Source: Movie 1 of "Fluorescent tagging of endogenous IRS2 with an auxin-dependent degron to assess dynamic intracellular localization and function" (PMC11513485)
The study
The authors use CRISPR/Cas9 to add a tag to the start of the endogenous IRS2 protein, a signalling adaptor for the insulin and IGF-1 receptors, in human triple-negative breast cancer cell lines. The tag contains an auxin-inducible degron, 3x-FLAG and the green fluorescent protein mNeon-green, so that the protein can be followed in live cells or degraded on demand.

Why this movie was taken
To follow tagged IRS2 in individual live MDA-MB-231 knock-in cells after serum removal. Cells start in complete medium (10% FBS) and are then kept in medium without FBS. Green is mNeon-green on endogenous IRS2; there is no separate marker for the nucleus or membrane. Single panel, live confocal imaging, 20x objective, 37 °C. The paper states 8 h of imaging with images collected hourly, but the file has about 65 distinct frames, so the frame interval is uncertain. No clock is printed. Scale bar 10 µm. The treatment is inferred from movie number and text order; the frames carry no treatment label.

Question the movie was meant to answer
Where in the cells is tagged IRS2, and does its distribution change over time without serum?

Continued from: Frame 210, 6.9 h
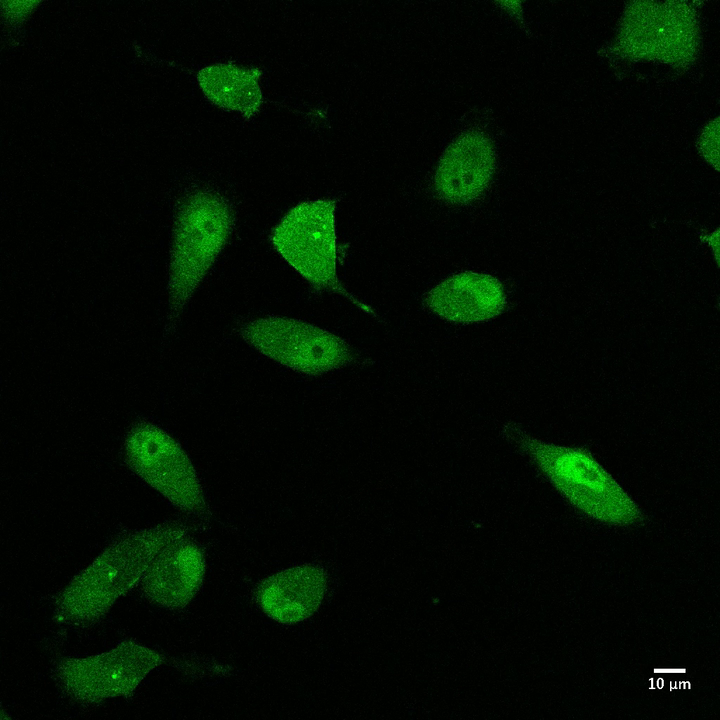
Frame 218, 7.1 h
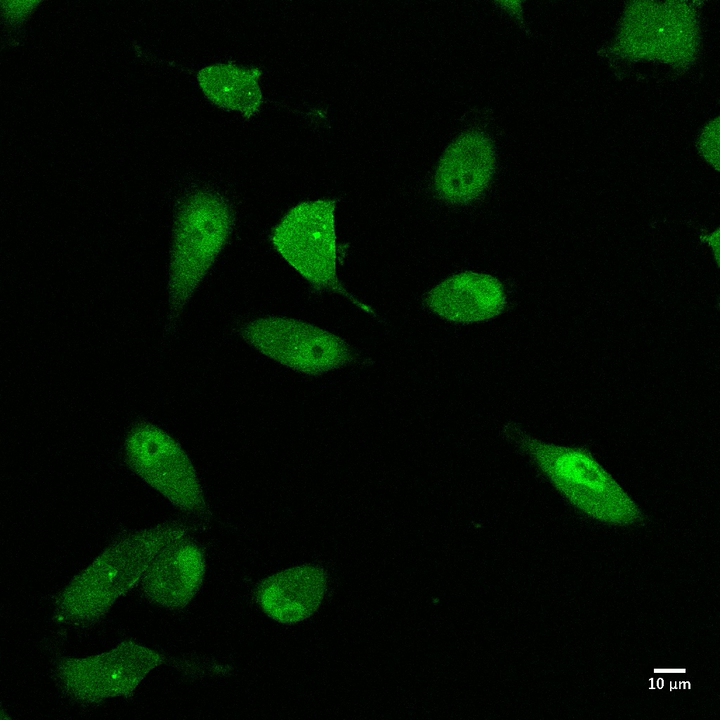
The cells show no visible change here: nuclear-enriched IRS2, the triangular cell's tether and individual puncta all hold still. This is probably the same hourly image being held, so it cannot test whether the plateau suggested at 6.9 h lasts.

The held view suggests that nuclear IRS2 is graded rather than all-or-none. The former polygonal cell and the cell above the lower-left group have clearly bright nuclei, while the cell above the spindle cell and the cell below the triangular one show only modestly brighter signal around their dark, probably nucleolar holes. Cells may therefore balance import, export and retention differently, although section height could also grade the signal. In other work, nuclear IRS1 binds UBF-1, a regulator of RNA polymerase I (PMC4443775), which would place some of it in nucleoli; these holes suggest that tagged IRS2 does not accumulate there.

The cell above the lower-left group also carries a small cytoplasmic punctum, so the 6.1 h split between punctate and nuclear patterns is not strict.

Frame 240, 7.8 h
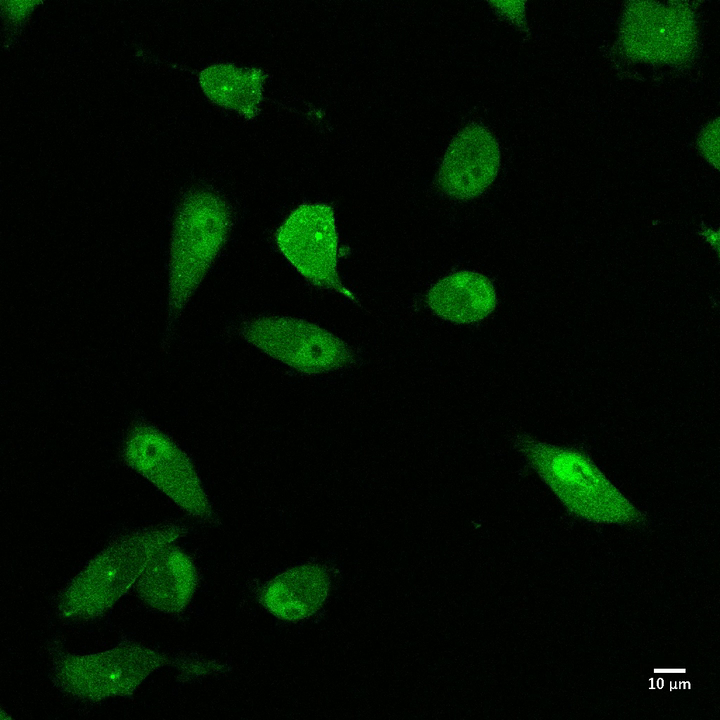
IRS2's nuclear enrichment persists through another small collective step, probably a new hourly sample, so the plateau suggested at 6.9 h now has real support. The former polygonal cell and the cell above the lower-left group keep bright nuclei with dark, probably nucleolar holes. The pair, the spindle cell and the tapered cell also keep nuclei at least about 1.5 times as bright as their cytoplasm, and the cells above the spindle cell and below the triangular cell stay modestly enriched. The two flat cells still have nuclei at only about 0.6 to 0.7 of the cytoplasmic signal. Import, export and retention therefore probably balance at a different level in each cell.

Shape changes are small and mainly retraction: the former polygonal cell and the triangular cell shorten their processes slightly, and the spindle cell rounds further, consistent with contraction and weaker adhesion. The spindle cell's bright region keeps its form around the dim area through this rounding, which fits an indented nucleus.

The triangular cell's dominant punctum also persists. A thin bright line where the upper flat cell meets its neighbour could be overlapping cell edges rather than membrane recruitment. Without a serum-fed control, the link to serum loss remains untested.

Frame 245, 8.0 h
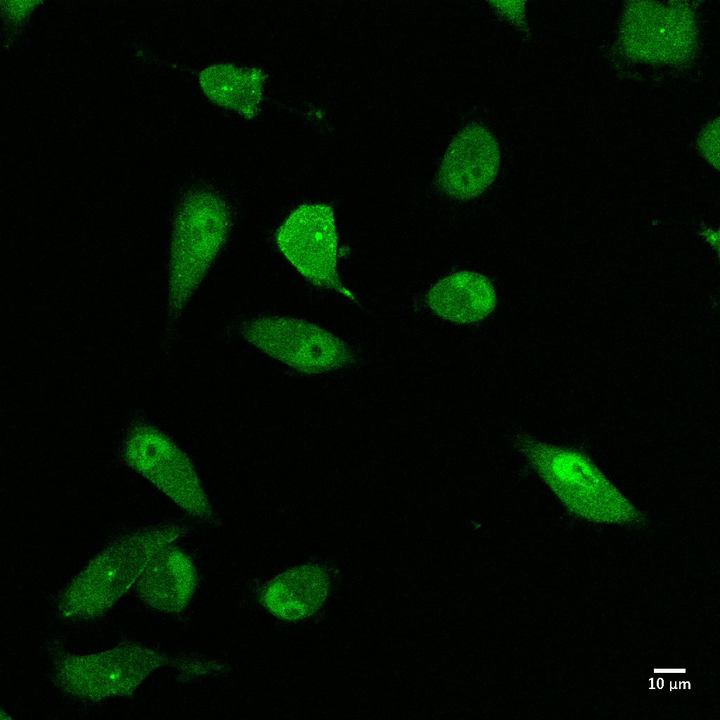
The cells show no visible change: nuclear-enriched IRS2, the triangular cell's dominant punctum and the shortened tether all hold still. This is probably the 7.8 h image being held, so it adds no independent support for a plateau.

The held view gives a last comparison of nuclei. The pair's right partner and the spindle cell have bright, indented regions of about 100 µm², close to the nucleus of the cell above the lower-left group, and the right partner's encloses a rounded hole, so both are probably displaced nuclei. The left partner's bright region, pressed to the side away from the flat cell, has no clear hole and remains the least certain.

Across the movie, IRS2 went from mainly cytoplasmic to nuclear-enriched in about two thirds of the dozen cells that stay in view, without consistent membrane recruitment. The flat cells and the contracted cell near the top kept dim nuclei and instead gained bright puncta. Altered import, export or retention during serum loss could explain the shift, but a serum-fed control and a nuclear marker would be needed to test it.

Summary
IRS2 normally carries signals from activated insulin and IGF-1 receptors to PI3K from the cytoplasm. At 0.0 h the tagged protein is diffuse there, with no nucleus clearly brighter than its cytoplasm. By 1.9 h the polygonal and spindle cells' nuclei outshine the cytoplasm, and by 2.9 h so do those of the separated pair and the cell above the lower-left group. This last one is the blebbing round cell of 0.0 h, which respread and elongated. By 8.0 h eight of the dozen cells that stay in view are nuclear-enriched, from about 1.3-fold to 2-fold, mostly around dark, probably nucleolar holes. The two flat cells and the contracted cell near the top keep dim nuclei throughout.

Regulated import, weaker export or nuclear retention, set differently in each cell, probably explains this; cytoplasmic signal falls as nuclear signal rises in several cells. Late shape changes are mostly retraction. The file holds nine evenly spaced images, each repeated for about 30 frames, which fits one image per hour; timing is only good to about an hour.

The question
Largely answered for location and change. IRS2 starts mainly cytoplasmic, with a few puncta, and becomes nuclear-enriched in most cells. The polygonal cell shows this best, going from about 0.7 to 1.8 times its cytoplasm between 0.0 and 2.9 h; the cell above the spindle cell goes from about 0.5 to 1.3 more slowly. No consistent membrane recruitment appears; the bright line between touching cells at 8.0 h may be overlap. The spindle cell and right partner are probably indented nuclei, but there is no nuclear marker, and focus or cell height may contribute. This movie has no serum-fed control, so it cannot show that serum removal causes the shift. Another movie of the paper, whose treatment I do not know, has several apparently nuclear-bright cells in its first image, so nuclear IRS2 is not peculiar to this recording.

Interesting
First, the cells that exclude IRS2 from the nucleus gain bright puncta instead. In both flat cells, granules beside the nucleus give way to one dominant punctum, and puncta there stand out two to three times more at 5.9 to 8.0 h than at 1.9 h; the triangular cell and the contracted top cell each keep one too. Persistence is sure, growth fairly sure because focus could help, identity unknown. In other work, tagged IRS2 co-localises with γ-tubulin at mitotic centrosomes in SUM-159 cells (PMC13187025). Co-imaging with pericentrin, EEA1 and LAMP1, with an untagged control for autofluorescence, would test this.

Second, IRS2-filled nuclei contain dark, probably nucleolar holes, whereas nuclear IRS1 is reported to bind UBF-1, a regulator of RNA polymerase I (PMC4443775). The holes are clear, their identity moderately likely. A fibrillarin or nucleolin marker would test it, and a full-length blot of nuclear fractions would check for a cleaved tag.

Third, neighbours differ in nuclear IRS2 even where one section cuts both nuclei. Cell cycle, residual AKT signalling or attachment could set the balance. Variation is likely real, but height still confounds its size. Z-stacks with a nuclear marker, cell-cycle and AKT reporters, and serum, IGF-1 or leptomycin B treatment would separate these explanations.

